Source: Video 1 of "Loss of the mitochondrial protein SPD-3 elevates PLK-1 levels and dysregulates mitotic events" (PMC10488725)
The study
The authors film early Caenorhabditis elegans embryos carrying mutations in spd-3, which encodes a mitochondria-localized protein, and compare their division with that of wild-type embryos.

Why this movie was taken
Several spd-3 mutant strains exist, and this movie shows one of them, spd-3(me85), which carries an early stop mutation. Left panel: wild type. Right panel: spd-3(me85). Both embryos express GFP::β-tubulin (green, microtubules), mCherry::γ-tubulin (red, centrosomes) and mCherry::histone H2B (red, chromosomes); the two red markers share one colour. Fluorescence confocal imaging, 17 z-planes 1.0 µm apart, every 15 s; whether frames are projections is not stated for this movie. Each panel has its own clock, apparently min:s: both start at 00:00, and in the last frame the left reads 04:00 and the right 10:30. What time zero corresponds to is not stated. Scale bars 10 µm.

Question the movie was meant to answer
How do microtubules, centrosomes and chromosomes look and behave over time in an spd-3(me85) embryo compared with a wild-type embryo?

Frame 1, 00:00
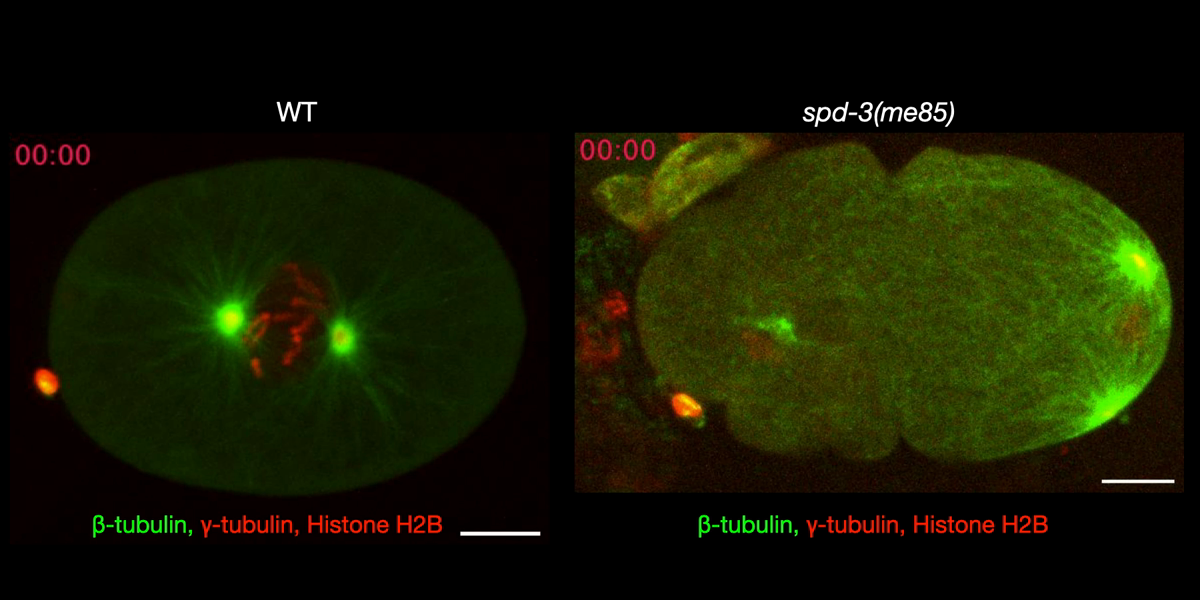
The one-cell *C. elegans* embryo must bring the egg and sperm pronuclei together, then build a spindle to divide their chromosomes. Sperm-derived centrosomes, marked by γ-tubulin, nucleate microtubules. In other work, dynein and dynactin are needed for centrosome separation, pronuclear migration, and centring and turning of the joined pronuclei and centrosomes (PMC5552355). The movie asks how this machinery fares when a mitochondrial protein, SPD-3, is disrupted.

The wild-type zygote has finished those movements and is in late prophase. Its two centrosomes, γ-tubulin cores in dense tubulin shells, flank centrally placed, condensed chromosomes along the long axis and send out asters. A faint histone haze still fills the nuclear region, from which tubulin is kept out, so the nuclear envelope is still a barrier. The polar body probably marks the anterior.

The *spd-3(me85)* zygote is at an earlier stage. One faint nucleus, probably maternal, lies in the anterior half beside a small tubulin patch, perhaps a meiotic spindle remnant. The other, probably paternal, sits at the posterior end between two asters roughly 20 µm apart near the cortex. Such wide separation before the pronuclei meet looks abnormal. Opposing mid-embryo indentations resemble pseudocleavage. Because the stages differ, the clocks cannot be compared directly, and this frame alone does not show failed migration.

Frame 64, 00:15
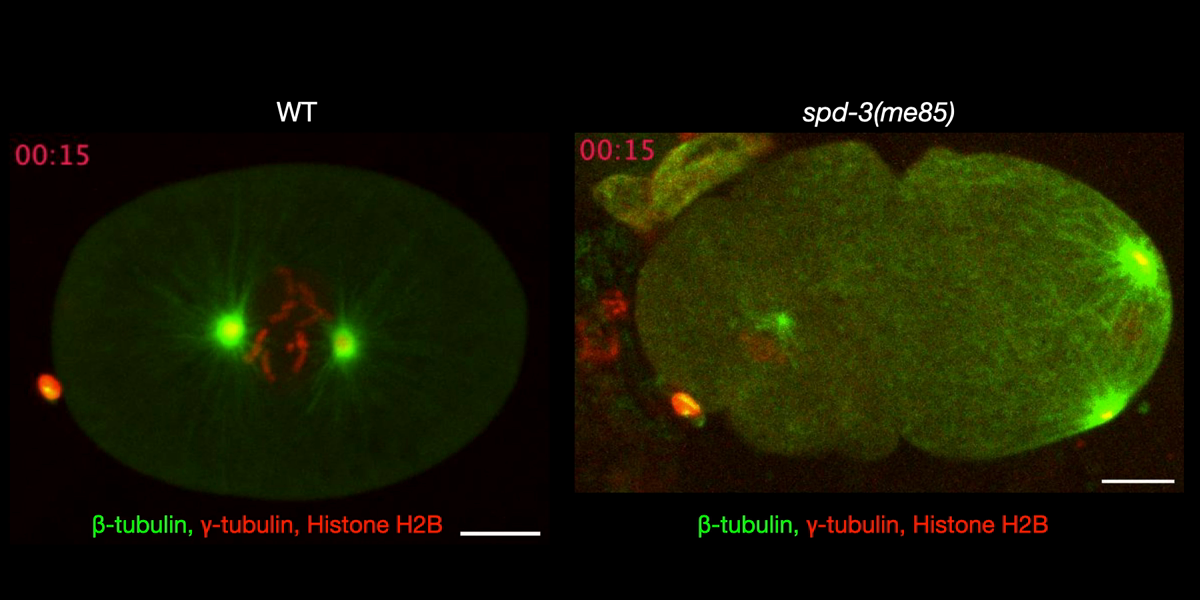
The wild-type zygote is still preparing to capture its chromosomes. They have shifted and reoriented between the centrosomes but have not lined up, while the centrosomes hold their spacing and long-axis alignment. The histone haze weakens slightly and the nuclear region's tubulin rises slightly but stays below that of the cytoplasm, so the envelope is probably just starting to leak rather than gone. Astral microtubules have changed pattern, as expected for fibres that grow and shrink within seconds.

In *spd-3(me85)*, neither pronucleus has clearly moved toward the other, and the asters remain about 20 µm apart at the posterior cortex. The lower centrosome's γ-tubulin core is more distinct, through either maturation or a small focal shift. Beside the anterior nucleus, the tubulin patch has lost its elongated strands and become compact. That is consistent with a meiotic spindle remnant disassembling, though its identity remains uncertain. Fifteen seconds is too short to call migration stalled.

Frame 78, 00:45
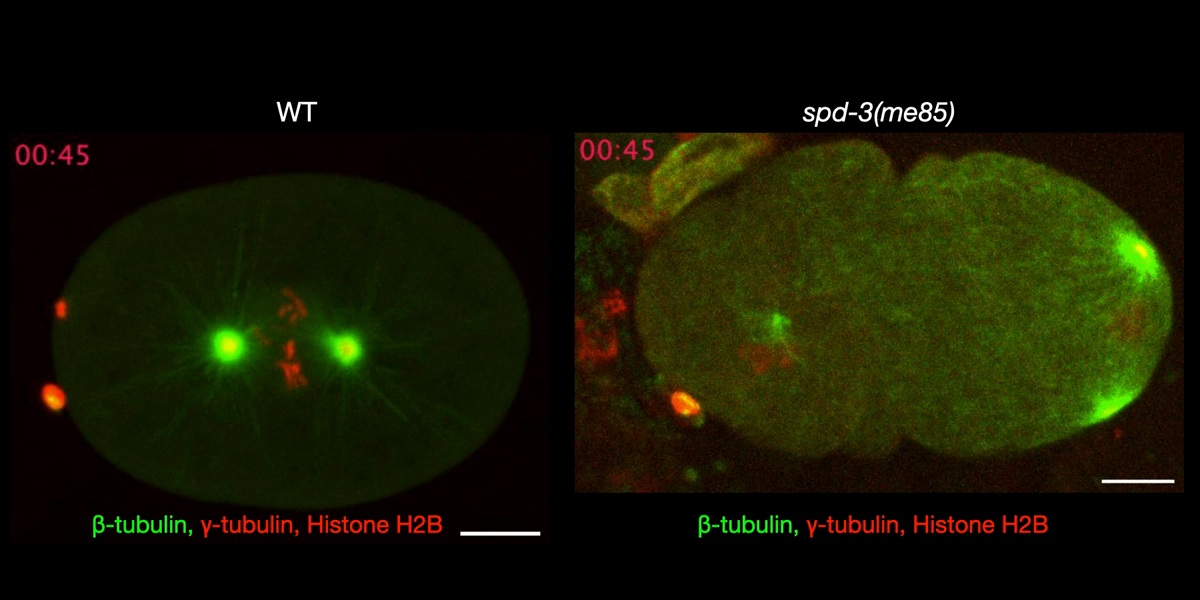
The wild-type zygote has entered prometaphase and is gathering its chromosomes between the two poles. By 00:30 tubulin in the former nuclear region has risen above the cytoplasmic level as the histone haze thins, so the envelope has become permeable; microtubules can then reach kinetochores, and attachment plus motor forces probably drive congression. Scattered chromosomes first draw away from the anterior centrosome, then collect into a narrower, still uneven band midway between the asters. The centrosomes keep their spacing. A second histone-positive body appears at the anterior cortex, most likely the second polar body entering focus, so some chromosomes may also be out of plane.

In *spd-3(me85)*, both pronuclei remain at opposite ends, so no productive migration is visible yet. The posterior asters spread slightly, from about 21 to 22 µm apart. The lower centrosome's γ-tubulin core dims back to its starting level, favouring focus over maturation as the cause of its earlier appearance. The lower mid-embryo indentation has become shallower while the upper one stays about 3.5 µm deep, so cortical contraction is not relaxing evenly. The small tubulin patch persists beside the anterior nucleus.

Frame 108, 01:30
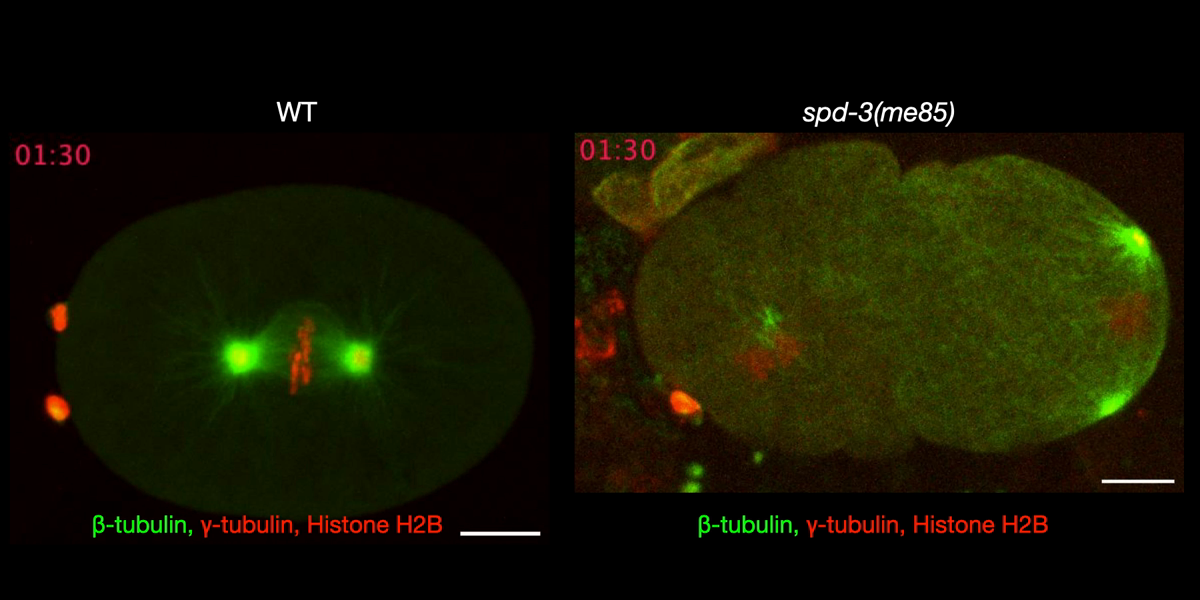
The wild-type zygote is completing congression and reaches metaphase, or very nearly so. One chromosome still trails toward the anterior centrosome at 01:00. By 01:15 all form a loose column, which tightens by 01:30 into a narrow plate across the spindle axis. Tubulin thickens between poles and chromosomes, probably as kinetochore microtubules accumulate and attachments become balanced. The plate's two offset columns may be incompletely merged parental sets or paired sister chromatids. Pole spacing dips by about 1 µm around 01:00–01:15 and then recovers toward 15 µm, as if newly attached chromosomes briefly draw the poles together; anaphase has not begun.

In *spd-3(me85)*, both pronuclei remain at opposite ends, despite microtubules reaching into the cytoplasm. The centrosomes keep moving apart, to almost 24 µm, mainly as the upper one travels along the cortex toward the anterior. Both pronuclei enlarge and gain histone signal, the paternal one by about a quarter in area, while staying diffuse. Pronuclear growth by import explains this better than compaction, though a focal change could contribute. The maternal chromatin now looks like two adjoining bodies. It may be lobed, or meiosis may have left extra maternal chromatin in the egg. Thin tubulin strands reappear beside it, weakening the earlier suggestion that this patch was disassembling.

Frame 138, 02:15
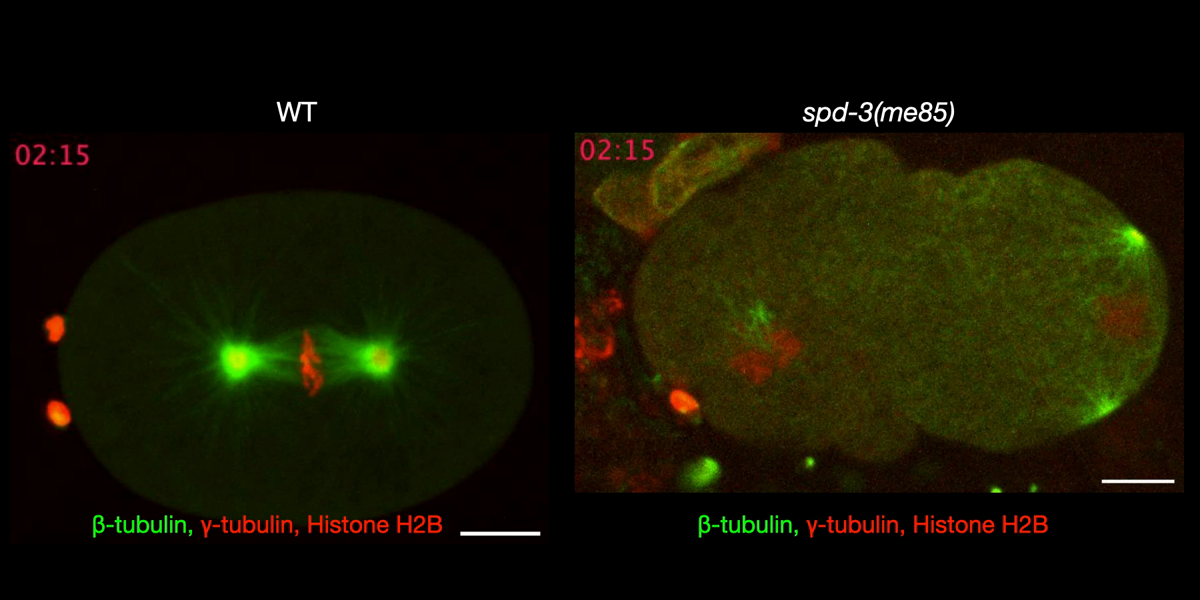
The wild-type zygote is in metaphase, and its spindle is probably now under stronger net outward pull. The two chromosome columns merge into one compact plate by 02:00, so incomplete congression explains them better than separated chromatids. Pole spacing grows from about 15 to 18 µm, almost entirely because the posterior centrosome moves posteriorly, and the plate shifts about 1 µm that way. In other work, stronger posterior cortical pulling by dynein displaces this spindle before anaphase, which fits here. Tubulin bundles between poles and plate become distinct, and the surrounding tubulin dome flattens. Sister chromatids have not separated.

In *spd-3(me85)*, neither pronucleus migrates. The centrosomes stop spreading and hold about 24 µm apart near the posterior cortex, both still carrying microtubules, although the lower one dims. The maternal chromatin is still two rounded bodies beside the persistent tubulin strands. On the upper side, the first furrow flattens while a second one, about 7 µm closer to the posterior, takes its place. Pseudocleavage contraction is therefore shifting along the cortex rather than tightening one fixed ring.

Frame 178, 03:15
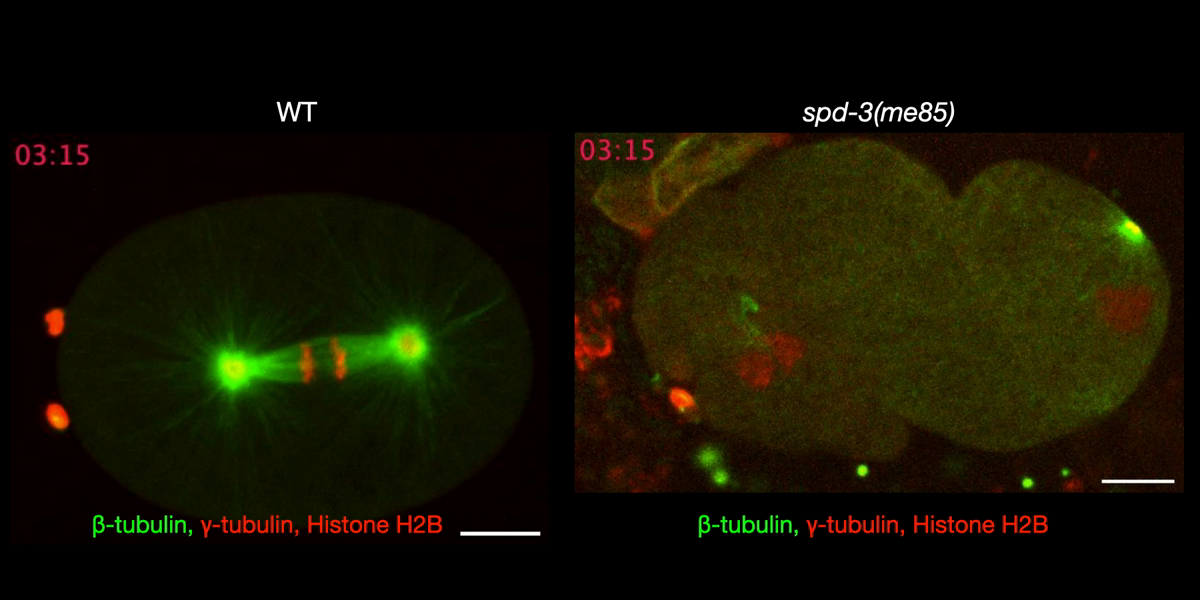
The wild-type zygote enters anaphase. Its plate tightens by 02:45, doubles by 03:00, and by 03:15 the sister chromatid sets lie about 4 µm apart. Cohesin cleavage by separase probably releases them. Pole spacing grows from about 18 to 22 µm while each set lies roughly 9 µm from its pole at 03:15, so spindle elongation (anaphase B) accounts for nearly all the separation. The posterior centrosome does most of the moving and swings off-axis, tilting the spindle. This fits stronger posterior cortical pulling and may begin the rocking known from other work.

In *spd-3(me85)*, both pronuclei remain apart with smooth, rounded chromatin. The lower posterior aster fades to near invisibility while the upper one persists. Its γ-tubulin core has faded along with its microtubules, which favours the whole centrosome leaving the imaged plane over microtubule loss alone. The posterior upper furrow deepens from about 3 to 6 µm. With no spindle nearby, cortical actomyosin probably drives it. The anterior chromatin remains two bodies, beside tubulin strands now hooked.

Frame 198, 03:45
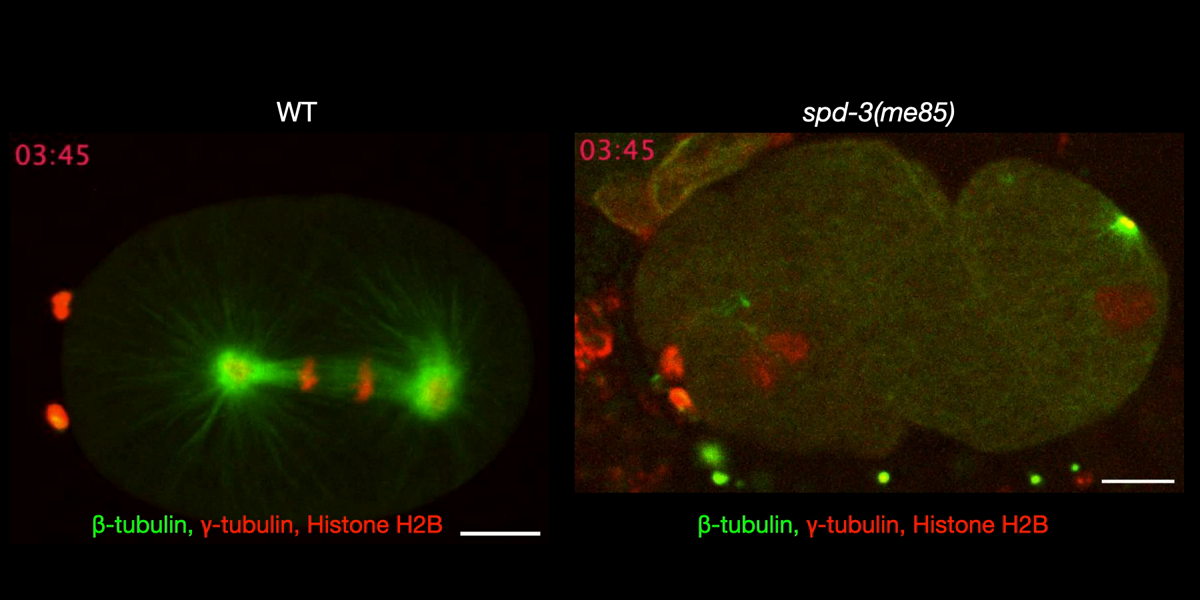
The wild-type zygote is in mid-to-late anaphase, with spindle elongation still separating its chromosomes. The sister sets move from about 4 to 7 µm apart as pole spacing grows from about 22 to 25 µm, while each set stays roughly 9 µm from its pole. The posterior centrosome swings across the long axis by more than 5 µm as the anterior one barely moves, supporting the suspected rocking. Uneven, alternating dynein pulls on the posterior aster probably drive it. That centrosome also becomes broader and more diffuse, perhaps as cortical forces begin pulling it apart. Only thin tubulin fibres span the gap between chromatids, and no cleavage furrow is visible.

In *spd-3(me85)*, the pronuclei remain apart. The upper aster stays at the posterior cortex with short microtubules fanning inward; the lower one is no longer visible. The upper furrow deepens slightly. A second bright histone body at the anterior edge resembles another polar body; if so, failed polar-body extrusion becomes a less likely source of the paired maternal chromatin.

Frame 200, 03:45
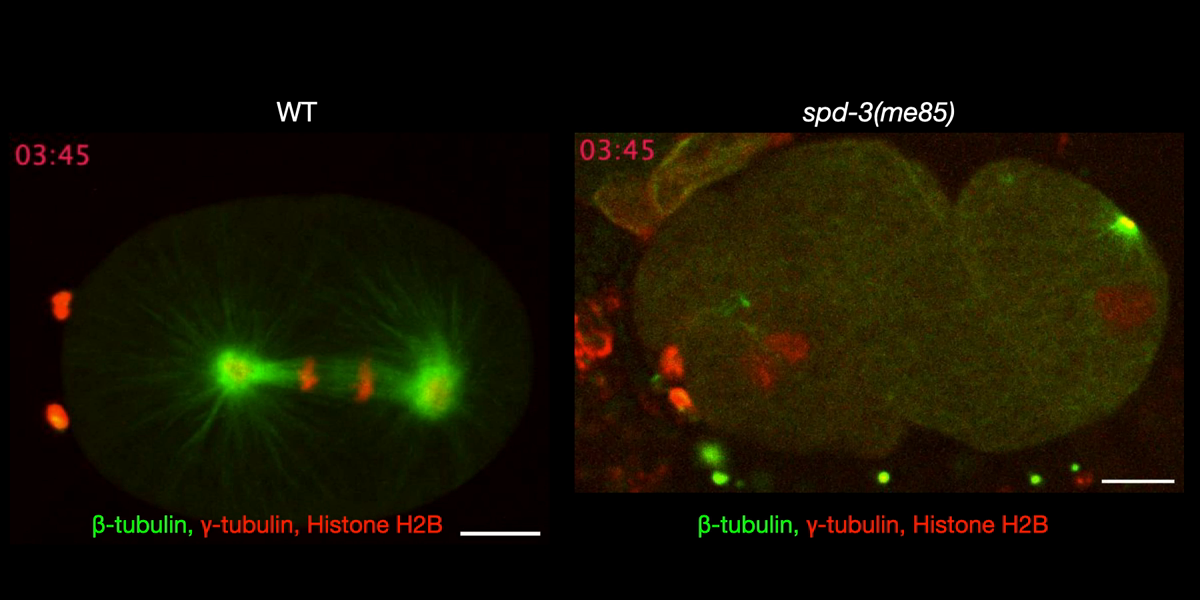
Neither embryo changes here, because both clocks still read 03:45 and the same time point is being held. The stillness therefore says nothing about a pause in wild-type anaphase or about stalled migration in *spd-3(me85)*.

The held view does allow one refinement. In the mutant, the anterior tubulin strands do not enclose the maternal chromatin. The brightest part lies roughly 9 µm from the larger chromatin body, with only a faint strand reaching toward it, and I see no aster or γ-tubulin-like core there. That arrangement fits leftover or ectopic microtubules, perhaps from the meiotic spindle, better than a working mitotic pole, though the identity remains a guess. The clearest microtubule-organizing centre in view is still the upper posterior centrosome, at the cortex and well away from the maternal chromatin.

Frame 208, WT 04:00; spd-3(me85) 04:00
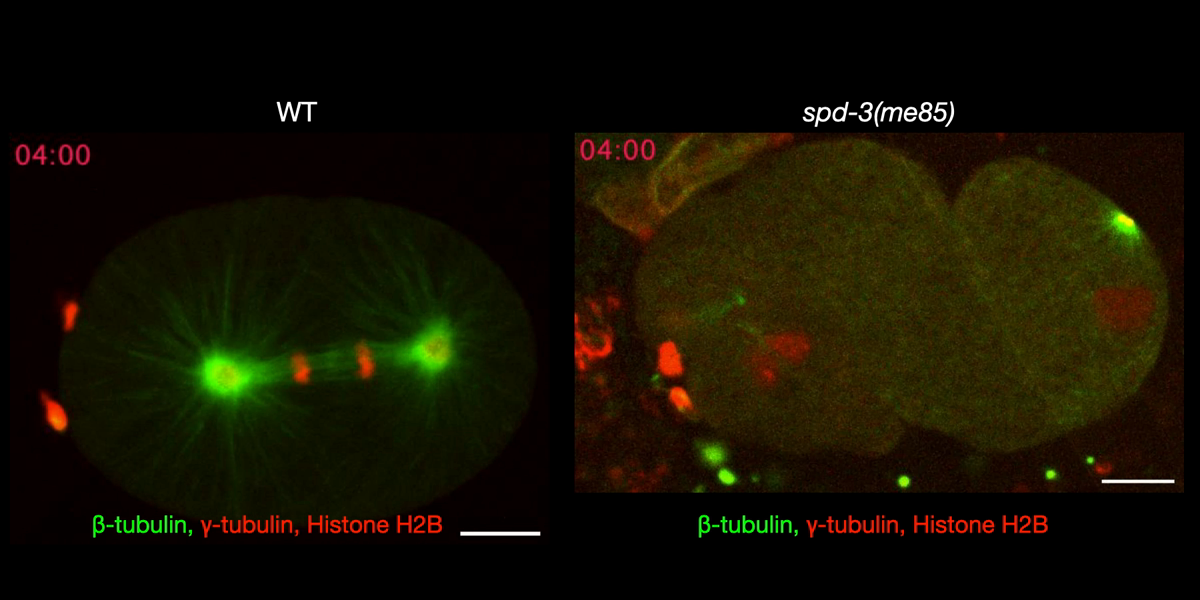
The wild-type zygote keeps separating its sister chromatids by stretching the whole spindle, which rocks back as it does so. Pole spacing grows from about 25 to 27 µm and the chromatid sets move from about 7 to 8 µm apart, with each set still 9–10 µm from its pole. The posterior centrosome recrosses the long axis by about 5 µm, against its previous swing, while the anterior one shifts much less. This reversal strengthens the case for rocking, probably from alternating dynein pulls at the posterior cortex. The posterior centrosome is compact again, so its earlier broadening was more likely motion or focus than early disassembly. Parallel tubulin bundles span the gap between chromatids, consistent with a midzone, but I see no clear furrow.

In *spd-3(me85)*, the pronuclei remain at opposite ends and the upper aster stays at the cortex. The anterior tubulin strands lengthen toward the anterior cortex, where a faint histone body begins to appear at their far end, and the neighbouring polar-body-like material enlarges. These microtubules may be remodelling or simply coming into focus together with that body; either way, they do not form a spindle around the maternal chromatin.

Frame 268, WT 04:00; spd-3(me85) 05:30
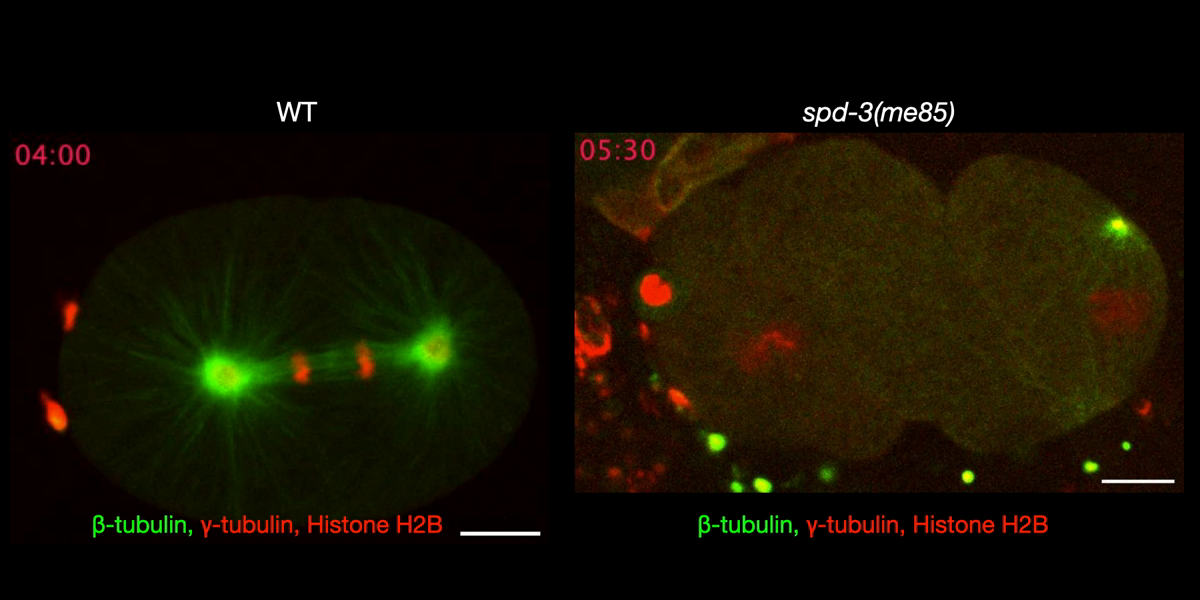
The wild-type panel is now frozen at 04:00, so it no longer serves as a live comparison.

In *spd-3(me85)*, chromatin appears to be condensing while the pronuclei remain at opposite ends. By 05:30 a bright, bent thread stands out within the histone haze of the posterior maternal body, while its anterior neighbour stays mostly diffuse. The paternal chromatin looks grainier. If this is prophase condensation rather than a focal change, the nuclear cycle is advancing without pronuclear meeting.

The anterior tubulin strands fade as a histone body emerges at their cortical end, becoming bright and two-lobed inside a tubulin-containing rim. This is probably a polar body entering focus, since a neighbouring body shrinks from view. The connection strengthens the idea that the strands are a meiotic spindle remnant.

At the lower posterior cortex, microtubules reappear, some reaching toward the paternal pronucleus. The lower aster's earlier fading was therefore probably at least partly focal, though no distinct γ-tubulin core is visible. The upper furrow becomes blunter, suggesting partial relaxation of cortical contraction without division.

